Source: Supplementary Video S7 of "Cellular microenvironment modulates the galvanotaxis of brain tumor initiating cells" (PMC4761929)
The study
The authors apply direct-current electric fields to patient-derived human glioblastoma cells (brain tumor initiating cells, BTICs) in a microfabricated chip, film their migration on a coated 2D surface or inside a 3D gel, and test the effect of inhibitors.

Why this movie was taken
It is a closer view of the 3D experiment. BTICs (probably line GBM612; the caption does not name it) are embedded in a gel of type I collagen and hyaluronic acid (1 mg/mL each) and allowed to spread for at least 36 h before filming. No drug is indicated. Single panel, greyscale transmitted light, no fluorescent marker; cells lie at different depths, so some are out of focus. Labels give a 1 V/cm field, cathode (-) left, anode (+) right, arrow pointing left. A small white dot on one cell in the first frame is probably a tracking mark (not explained). 145 frames; the clock runs 00:00 to 12:00, labelled "MM:HH" but most likely hours:minutes, so about 5 min per frame over 12 h. Scale bar 50 µm.

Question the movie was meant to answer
How do cells embedded in a 3D matrix change shape and move while an electric field is applied, and does their movement have any directional bias?

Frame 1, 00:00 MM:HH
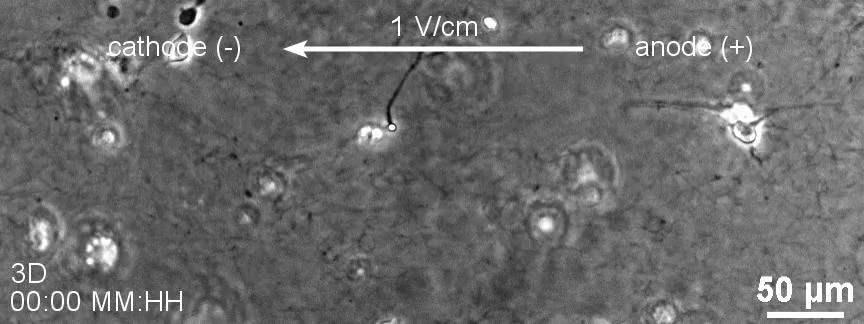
These glioblastoma initiating cells are embedded in collagen I and hyaluronic acid, so they must move by pulling on fibres and squeezing through pores. In such gels, glioma cells typically extend a thin, actin- and microtubule-supported process, anchor it through integrins (and CD44 for hyaluronic acid), then use myosin to draw the body and stiff nucleus forward. A direct-current field can bias this cycle, perhaps by redistributing charged membrane receptors or altering ion entry, so that one side of the cell becomes the front. The preferred pole varies with cell type and surroundings (on collagen-coated glass, four of five glioblastoma lines moved anodeward, PMC9027426), so the experiment asks which way, if any, these cells turn in 3D.

The cells start with mixed shapes and no common front. Near the anode, a thick, refractile body, possibly two cells in contact, holds a slender process tens of micrometres long toward the cathode and a short branch across the field. Toward the anode it sends only a short process, which meets a long thin line that may be a gel fibre rather than cell. The marked cell has a compact body and one long process running obliquely, slightly anodeward; the bright dot where they meet may be a tracking mark or a small refractile bleb. Many others look rounded, though several lie out of focus and may hide thin processes. These extensions probably grew during the 36 h or more of spreading, so their orientation is a baseline rather than evidence of a field response; a single frame cannot show movement.

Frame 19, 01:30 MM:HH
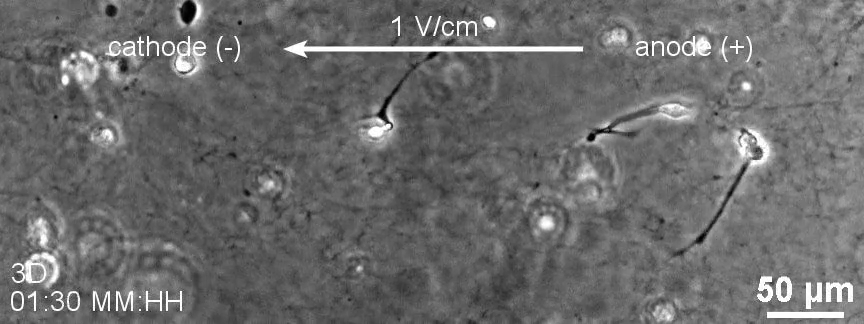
The two cells near the anode are breaking symmetry and pulling apart, confirming that the thick body was a pair. One sends its process further cathodeward, reaching the region of a rounded neighbour by about 30 minutes, and drops its short anodal contact within the first 10 minutes. Its body then narrows and follows about 50 µm cathodeward, slowing after the first hour. The tip spreads into a crosswise foot, slips back about 15 µm between 00:40 and 01:00 as the body is drawn in, then holds and finally sprouts a backward-pointing branch. This fits a front that partly yields under load before re-anchoring on fibres, with myosin hauling the nucleus forward, then a renewed search for a path.

Its partner barely moves, but its short branch explores with several prongs and then consolidates into one process of about 80 µm, angled across the field with a cathodeward component. A bulge at the process base may be the body starting to enter it. The marked cell mainly thickens its process base, while a cell toward the cathode advances about 35 µm cathodeward. Most rounded cells stay put, arguing against gel drift. This suggests a cathodal bias, but few cells are moving and there is no field-off comparison.

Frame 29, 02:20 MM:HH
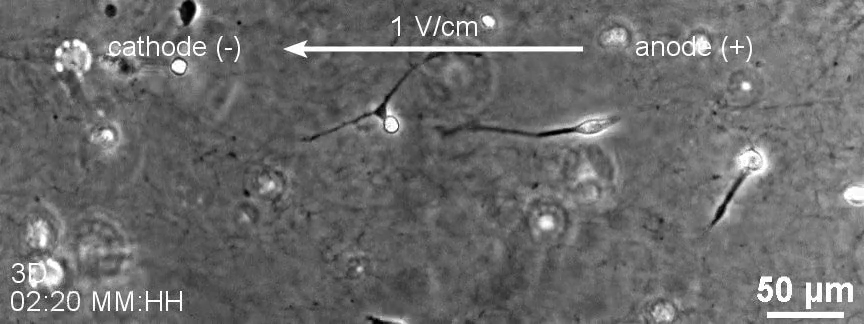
The leading cell is now migrating in clear saltatory steps toward the cathode, its process and body advancing partly out of phase. The body first lurches forward while the fork resolves into one forward process; then the tip elongates quickly as the body slows, and the body speeds up again near the end. Overall the tip gains about 100 µm and the body about 50 µm, and the thin anodal tail lets go. This fits protrusion, anchorage and myosin-driven nuclear pulling, with rear adhesions probably released last.

The marked cell grows a second process of about 50 µm toward the cathode while keeping its older anodeward one. Between 01:45 and 01:55 its blurred body drains through the bright dot at the process base, which swells into a sharp sphere about 10 µm wide. The dot is therefore part of the cell, and the transfer fits a soft body squeezing through a narrow gap into the focal plane. The cell is repolarizing but not yet travelling.

The partner's process ends in a thickened foot by 01:45, then shortens from nearly 90 to about 50 µm with the body almost stationary. The earlier basal bulge was therefore not sustained body entry; its anchorage probably failed. A knobbly round cell near the cathode moves back about 15 µm anodeward by 02:00 before turning round again. The field may bias which protrusions persist, without guaranteeing movement.

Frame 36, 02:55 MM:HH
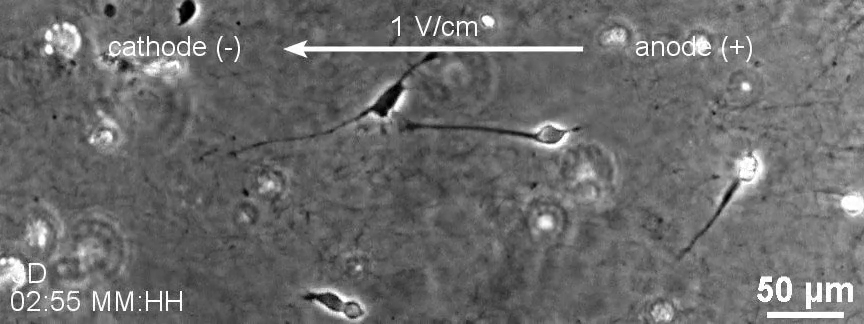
The marked cell now shifts from a rounded body beside a branch point to a spindle in line with both processes. Its sphere empties back into the branch point by about 02:30, and the body then elongates into the base of the older anodal process. The cathodal process gains roughly 70 µm, mostly by 02:45. Between 02:50 and 02:55 the outer 35 µm or so of the anodal process pulls in, leaving a dense club. So abrupt a loss suggests rear adhesions failing under tension, though the body has not yet travelled cathodeward.

The leading cell's body advances steadily, about 30 µm, while its tip stalls after 02:45 beside the marked cell; contact is uncertain without depth information. The partner regrows its process to nearly 80 µm with its body still fixed, so the earlier failure was temporary.

Another process-led cell enters, its tip advancing about 40 µm cathodeward. The knobbly cell near the cathode, which had reversed earlier, now moves about 20 µm cathodeward beside a stationary neighbour. That argues against drift but adds only modestly to the bias.

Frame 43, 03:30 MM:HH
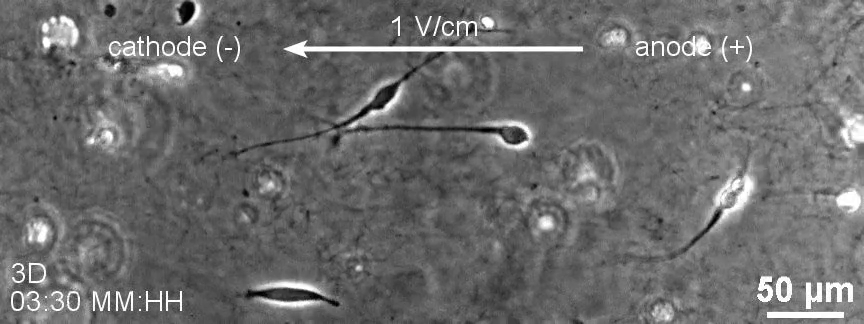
The partner finally converts protrusion into travel. Its process first grows about 40 µm, its tip bending from an oblique path toward the cathode by 03:20. Only then does the round body stretch into the process base and shift nearly 20 µm, mostly after 03:25, leaving a thin tail. Steering thus precedes nuclear advance, probably because new anchorage lets myosin pull the body into a tight pore.

The lower process-led cell completes this step earlier: its round body merges into the process by 03:05, and the resulting spindle keeps advancing cathodeward at its tip while its rear follows more slowly.

The leading cell loses its short tail, and its body moves over 20 µm as its tip resumes growth, passing the marked cell's body and reaching its cathodal process. A shared fibre or contact guidance is possible.

The marked cell stays nearly stationary but rebuilds its anodal side: the shortened process regrows by about 50 µm, on a new course further across the field rather than its old one along it. It is again bipolar, so a failed rear can re-anchor as well as release. The knobbly cell exits cathodeward and another body enters from the anodal edge, while rounded cells remain fixed.

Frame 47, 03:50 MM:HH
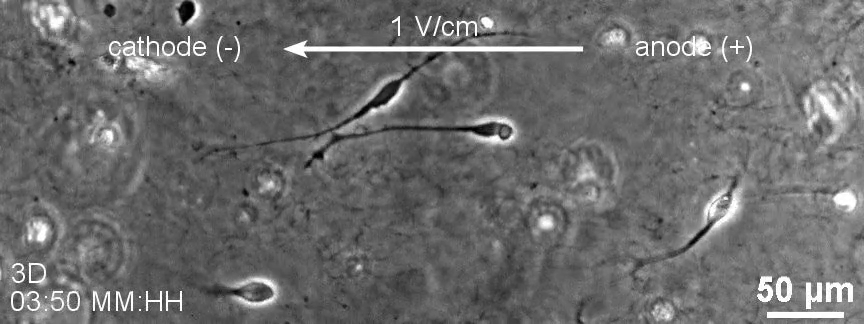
The lower process-led cell now shows the rear-release phase most clearly. Its tail retracts about 40 µm, mostly between 03:35 and 03:45, while its front gains only about 25 µm, so the spindle shortens into a teardrop that still points cathodeward. This fits stored myosin tension collapsing the rear once its adhesions yield.

The leading cell re-engages its body too. From about 03:45 the body tapers into the process base and advances roughly 10 µm, leaving a small rounded knob behind, perhaps a bleb or squeezed rear cytoplasm. Its pronged tip advances nearly 20 µm but veers away from the marked cell's process, weakening the contact-guidance idea.

The partner's body narrows and follows its process another 10–15 µm, while the tip makes no clear gain. The marked cell stays put, its regrown anodal process thickening without clearly lengthening, so renewed bipolar anchorage may be holding it in place. A body near the anode moves cathodeward while blurring, probably changing depth.

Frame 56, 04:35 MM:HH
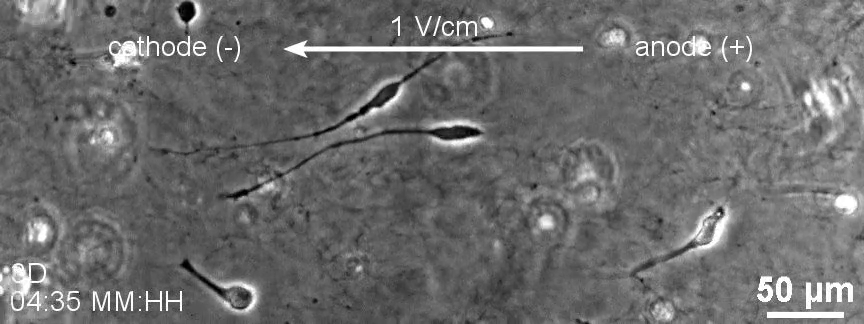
The leading cell re-enters a productive phase, its front and body now advancing together. Its process gains nearly 60 µm cathodeward on an oblique path, passing a rounded cell that does not move, so they may lie at different depths. The body follows by about 25 µm while the rear knob is reabsorbed, briefly reappears, and gives way to a smooth spindle. That reversibility favours a pressure-driven bleb or squeezed cytoplasm over shed material.

The partner's body pinches into an hourglass around 04:05, then passes forward about 15–20 µm as its tail retracts. This fits the nucleus squeezing through a tight pore with myosin pushing from behind, though the nucleus cannot be identified with certainty.

The lower cell redirects its process obliquely, and it straightens into a flared foot as the body rounds, suggesting tension on a new anchor. The marked cell extends its cathodal tip about 30 µm, yet its body stays fixed with the anodal process intact: a longer front alone does not produce travel.

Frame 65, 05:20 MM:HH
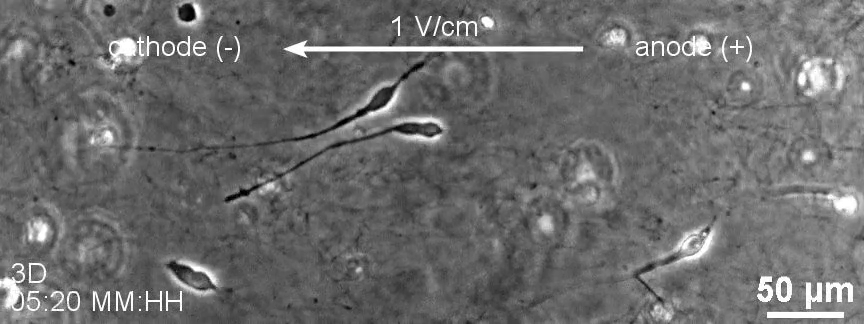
The marked cell finally loses its grip on the anodal side. Its anodal process stays long until about 05:10, then pulls in by roughly 50-60 µm within 10 minutes, leaving a thicker, shorter stalk, while the cathodal tip has gained about 30 µm. So abrupt a loss suggests adhesions failing under tension rather than gradual disassembly. The body has not yet followed, so whether bipolar anchorage was holding it back remains untested.

The lower cell's new foot proves to be a working anchor. Its body becomes two-lobed by 04:50, enters the process by 05:00 and moves about 30 µm, though the tip gains only some 10 µm. The constriction fits a nucleus squeezing through a pore.

The leading cell's tip stalls, briefly forking near 05:00, while its body advances about 25 µm, half of it after 05:10 as the tail shortens. The partner's body also creeps cathodeward, but its front sends a branch slightly anodeward, so exploration is not strictly cathodal.

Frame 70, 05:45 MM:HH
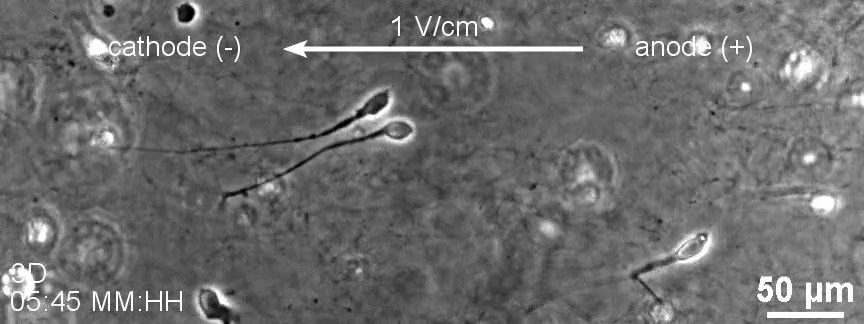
The marked cell now completes its shift from bipolar to single-fronted. Its remaining anodal stalk shortens by roughly 25 µm until almost nothing is left behind the body, while the long cathodal process persists. The body has crept only about 5 µm cathodeward, so rear release is followed by little travel so far; nuclear confinement or weak traction may still limit it.

The leading cell draws its body forward about 15 µm, rounding its rear, while its tip barely gains and ends slightly splayed. This again fits pulling against an anchored front.

The lower cell breaks the pattern. After 05:25 its cathodal point collapses, the spindle becomes compact and refractile, and the body moves about 20 µm, mostly across the field and slightly anodeward, with a dark lobe ahead. Lost front adhesion followed by repolarization is plausible, so the field's bias is reversible.

The partner drops its tail spike but barely advances, keeping both front branches. Near the anode, two bodies advance cathodeward about 15 µm, one mostly in the first 10 minutes. Another rounded cell enters there with no process of its own visible; it sits beside a long thin line that predates it, probably a gel fibre.

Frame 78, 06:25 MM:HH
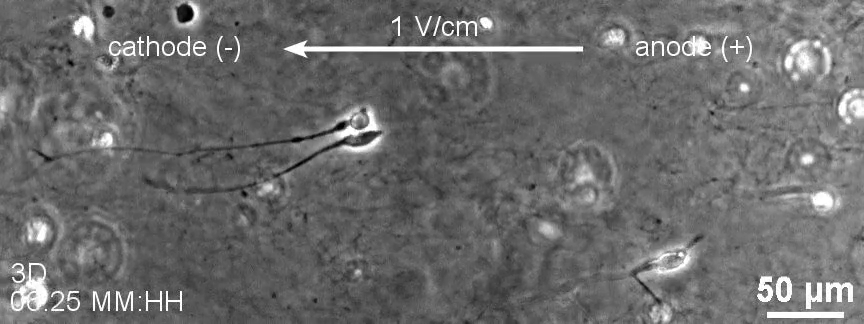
The marked cell now converts its single-fronted shape into travel. Its cathodal tip gains roughly 45 µm, mostly by 06:00, and ends in a small fork; its body then stays pinched into two lobes until 06:20, before the rear lobe merges forward by 06:25, leaving a rounded body and a tiny rear knob. The body advances about 15 µm, after the anodal process was lost, which supports the idea that bipolar anchorage had been restraining it. The pinch is probably a nucleus or cytoplasm squeezing through a pore under rear myosin pressure.

The leading cell passes through a similar neck faster: its round body enters the process base by 06:00, becomes a spindle with a pointed tail and moves over 20 µm. Its tip also gains about 50 µm, bending from its oblique path into line with the field.

The partner's body follows about 15 µm, stretching a new tail while both front branches persist. The lower cell leaves across the field, so not every cell obeys the cathodal bias.

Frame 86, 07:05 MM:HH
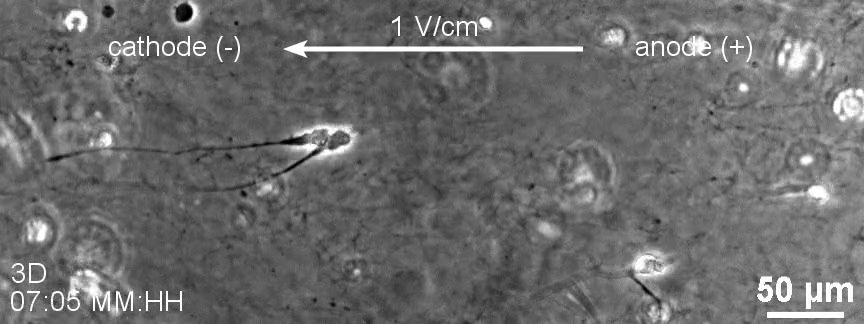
The marked cell now overtakes the former leader. By 06:40 its round body has stretched into the process base. It then advances in a second spurt after 06:50, about 30 µm in all against roughly 15–20 µm for its neighbour, and the two bodies line up. They may be touching or merely overlapping in depth, but neither turns away. Meanwhile, the marked cell's hooked tip straightens into a thick foot and gives back about 10 µm, consistent with the front bearing load and partly slipping as myosin hauls the body. The neighbour's tip fades, probably leaving focus.

The partner pinches into two lobes by 06:50, then rounds up about 12 µm further cathodeward as its tail withdraws. Its anodeward-leaning branch persists.

A knobbly cell at the cathodal side provides the clearest exception: it extends a lobe anodeward by 06:40 and its body follows, totalling about 35 µm. Movement against the bias argues further against gel drift and suggests that the field weights polarity rather than dictating it.

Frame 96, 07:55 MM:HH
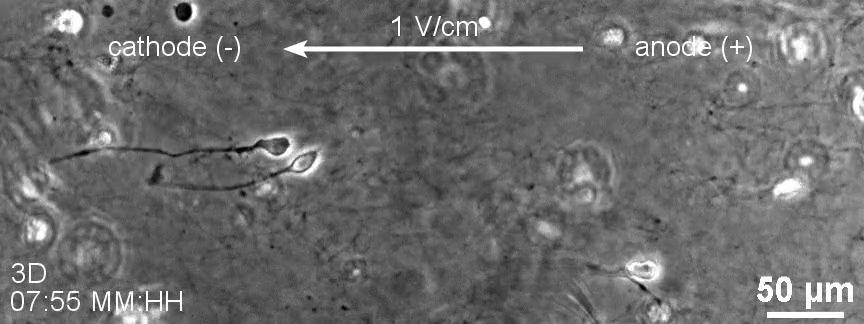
The two aligned cells now separate, each body following its own process, so they formed no lasting attachment. The marked cell's body enters its process by 07:15–07:20 and advances about 25 µm in all. The former leader's body squeezes into two lobes around 07:20, merges into a spindle by 07:35, moves over 20 µm, then stalls from 07:40.

That stall accompanies failure of the leader's front. Its faint process comes back into focus and shortens by nearly 50 µm between 07:30 and 07:55, ending in a dense, crosswise foot. Lost adhesion under myosin tension, with membrane and cytoskeleton bunching at the tip, is likely. The marked cell's foot slips back 10 µm or more by 07:40 but regrows thinly, and its body keeps moving.

Near the anode, a round cell constricts, then jumps about 13 µm cathodeward into its process by 07:40. The partner creeps under 10 µm, still branched. The knobbly exception keeps going the other way, gaining more than 25 µm anodeward as it also shifts across the field and blurs, probably changing depth. Its movement is sustained rather than a brief slip.

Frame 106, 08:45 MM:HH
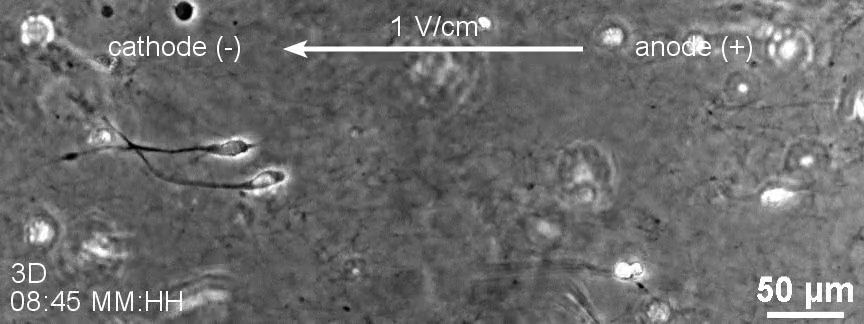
The former leader rebuilds its front by steering around the failure. Its crosswise foot, which I read as bunching at a failed tip, becomes a growing end: it extends across the field to the marked cell's process by 08:00, crosses it, and continues obliquely cathodeward by about 50 µm overall. The right-angle bend relaxes into a smooth curve by 08:30, suggesting tension on new anchorage. The crossing does not stop either cell, so they may lie at different depths.

The marked cell also explores across the field; its tip turns sharply by 08:10, loses that extension by 08:30, then its dense end slips back about 15 µm. Yet its body advances about 25 µm, pinching by 08:20 before the rear lobe empties into the front. The leader's body pinches and follows about 25 µm, consistent with confined nuclear passage.

Meanwhile two blurred cells in the cathodal half travel the opposite way. One, probably the knobbly exception, stretches and moves about 45 µm anodeward; the other leaves a stationary round cell and moves about 40 µm anodeward and a similar distance across the field. At this stage cells moving against the bias are as fast as those following it.

The partner gains about 10 µm and becomes two bright lobes by 08:45; constriction or early division are both possible.

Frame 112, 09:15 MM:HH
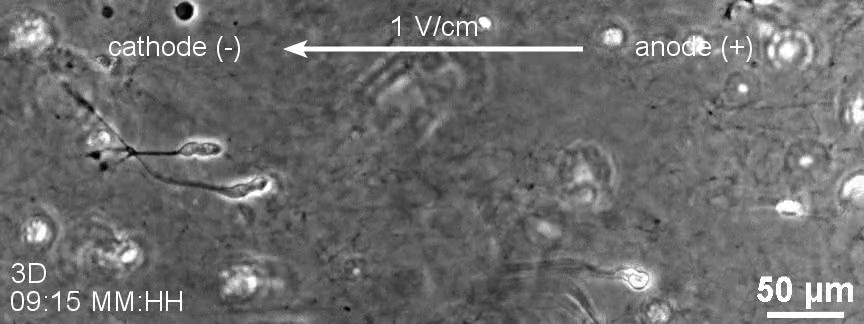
The marked cell keeps hauling its body cathodeward while its front fails and splits. From about 08:50 it grows a short branch beside the crossing, the old tip slips back roughly 15 µm, and both stubs end in dense knobs by 09:10-09:15. Yet the process behind the crossing straightens and the body follows it about 20 µm, losing its tail. The crossing itself stays fixed, so anchorage there, perhaps on a shared fibre or the other process, may now carry the traction.

The former leader's oblique process becomes traceable farther, through growth or focus. Its body starts into the process base around 09:05, necking into two lobes while its rear advances under 10 µm.

The partner loses the anodeward-leaning side branch it had kept for about four hours: the last stub is gone by 09:00. Becoming single-fronted does not send it forward. Its lobes merge, reappear and round up, favouring blebbing or reversible constriction over the division I raised, and it slips back about 5 µm. The round cell near the anode also slips back nearly 10 µm.

Two blurred cells continue anodeward, by about 25 and 15 µm, while stationary round cells again argue against drift.

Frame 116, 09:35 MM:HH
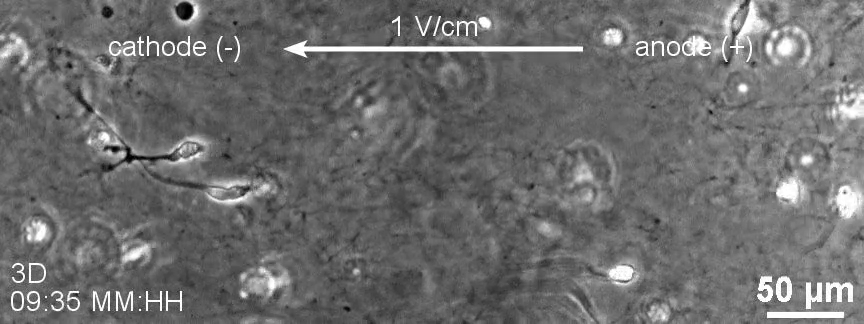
The two front-running cells keep drawing their bodies cathodeward although neither front advances clearly. The former leader starts slowly, then its body passes into the process base mainly after 09:25, gaining about 15 µm and clearing a stationary rounded cell that it had overlapped, probably at another depth. The dense part of its oblique process meanwhile shifts back under 10 µm, perhaps slipping under myosin tension, though focus could contribute. The marked cell's two-lobed body shortens into a teardrop and gains about 8 µm; its older stub pulls toward the crossing while the other thins and lengthens. The crossing barely moves, which still fits local anchorage there.

The partner recovers from its slip: its knobbly body elongates, then rounds up about 10 µm further cathodeward, so that setback was temporary.

Exceptions persist. The two blurred cells in the cathodal half keep moving anodeward, by roughly 15 and 8 µm, while a new spindle enters near the anode moving mainly across the field behind its process. A neighbouring cell there rounds up and shifts sideways. The bias remains a tendency, strongest in the process-led cells.

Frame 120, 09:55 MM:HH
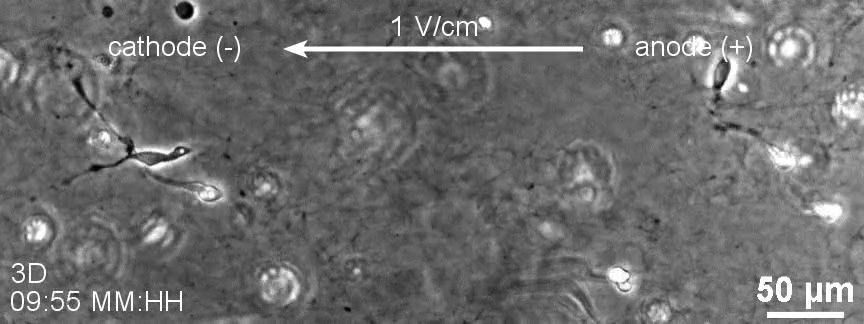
The marked cell now resolves its split front. By 09:45 the dense older stub has collapsed into the crossing, while its thin rival has thickened and lengthened by 10–15 µm cathodeward. The body enters the process base at the same time, its main mass advancing roughly 20 µm and leaving a small rear knob. One branch probably gained firmer anchorage and took over traction.

The former leader's body rounds up about 14 µm further cathodeward, now well clear of the stationary rounded cell behind it. That fixed neighbour again shows that the gel is not carrying the cells along.

Near the anode, the spindle advances about 40 µm across the field, its thick front leading its body. A round cell there shifts about 20 µm, also mainly across the field but the opposite way, as its process becomes visible cathodeward; the two fronts converge, suggesting shared fibres, though contact is unproven. The edge cell moves about 11 µm cathodeward.

The partner only reshuffles its lobes. Two blurred cells continue anodeward by 10–15 µm, so process-bearing cells still carry most of the bias.

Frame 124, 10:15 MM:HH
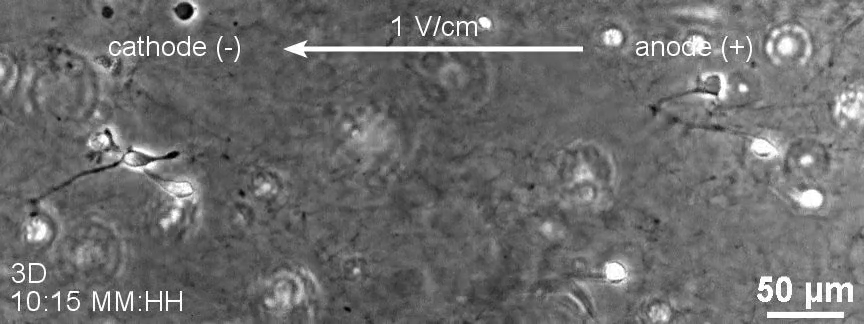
The former leader loses its front again but keeps travelling. Its oblique process beyond the crossing shortens by roughly 40 µm, mostly after 10:00, ending in a bent stub near a rounded cell, yet its body advances almost 20 µm. Adhesions nearer the crossing probably still carry its traction. The marked cell does the opposite: its cathodal process gains over 20 µm, mainly by 10:05, while its body rounds up at the crossing under 10 µm ahead. Its rear knob condenses into a dense club behind a thinning neck, probably contracting before release.

Near the anode, the spindle repolarizes: its body compacts by 10:05, then a cathodal process grows almost at right angles to its earlier path. The round cell's process lengthens about 40 µm and its body follows about 17 µm. Both tips converge, keeping shared fibres plausible.

The partner's lobes merge into one body, weakening the division idea further. A blurred cell moves about 12 µm anodeward, still an exception.

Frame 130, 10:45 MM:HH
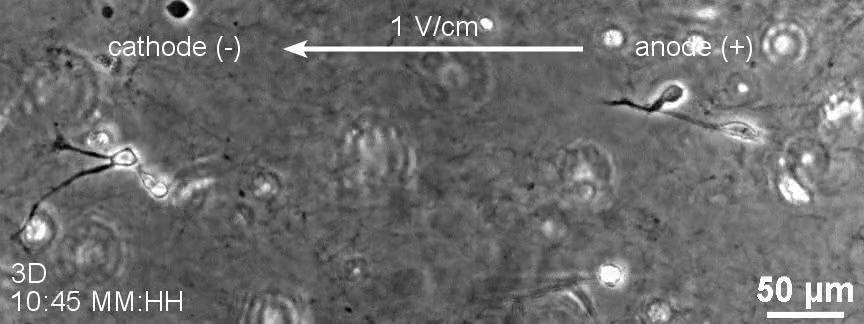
The two converging cells near the anode now pull their bodies cathodeward. The spindle's body pinches into two lobes by 10:25, its rear empties forward by 10:40, and it advances about 27 µm behind its redirected front. The round cell waits until about 10:30, then flattens into its process and gains about 15 µm. One process extends about 30 µm cathodeward beyond their junction; its owner is unclear, but a shared path is now more plausible. A third cell there curves out a process across the field, then shifts about 10 µm in the last five minutes.

At the crossing, the bent stub regrows nearly 30 µm, mostly by 10:25, and flares. The longer process bends across the field, adding about 20 µm. The marked cell draws in its rear club and gains about 9 µm, with the leader about 14 µm. Their overlap makes my assignment of these fronts uncertain.

A blurred cell that has been moving anodeward passes just behind the leader, gaining about 20 µm anodeward and as much across the field. The two go opposite ways without visibly halting each other, so they probably lie at different depths. The partner transiently becomes two-lobed, again with little travel.

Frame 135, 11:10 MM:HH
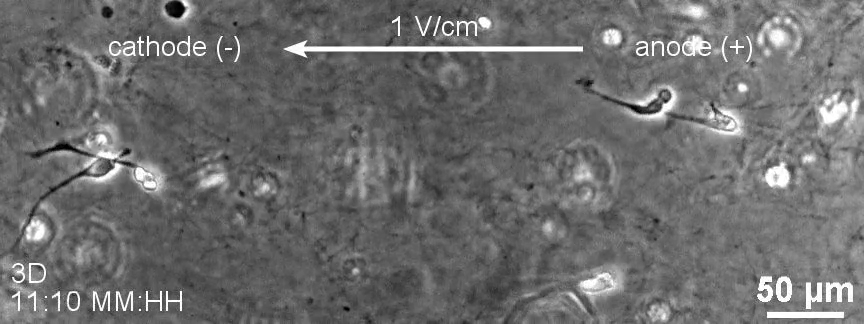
The marked cell now settles which front it uses at the crossing: by 11:00 its body has passed into the longer, curved process, advancing about 18 µm and leaving a small dark knob behind. The shorter process therefore probably belongs to the former leader, as assigned. That process drops its flared foot for a single tip and gains about 15 µm cathodeward, while its two-lobed body follows by only about 7 µm.

Near the anode, the same cycle repeats. The process beyond the junction is now clearly continuous with the cell that entered as a spindle, which leads the pair. It gains nearly 20 µm after 10:50 and ends in a thickened foot as most of the body slides into its base, leaving a round rear knob. The former round cell, now the spindle behind it, moves about 15 µm and grows a new branch across the field, so exploration continues beside an established cathodal process. Their third neighbour rounds up about 10 µm further cathodeward, perhaps detaching or preparing to divide.

The partner splits into two lobes across the field by 11:00, then realigns and shifts about 8 µm cathodeward; squeezing seems likelier, but division is not excluded. The blurred anodeward traveller slows, shifting only about 5 µm.

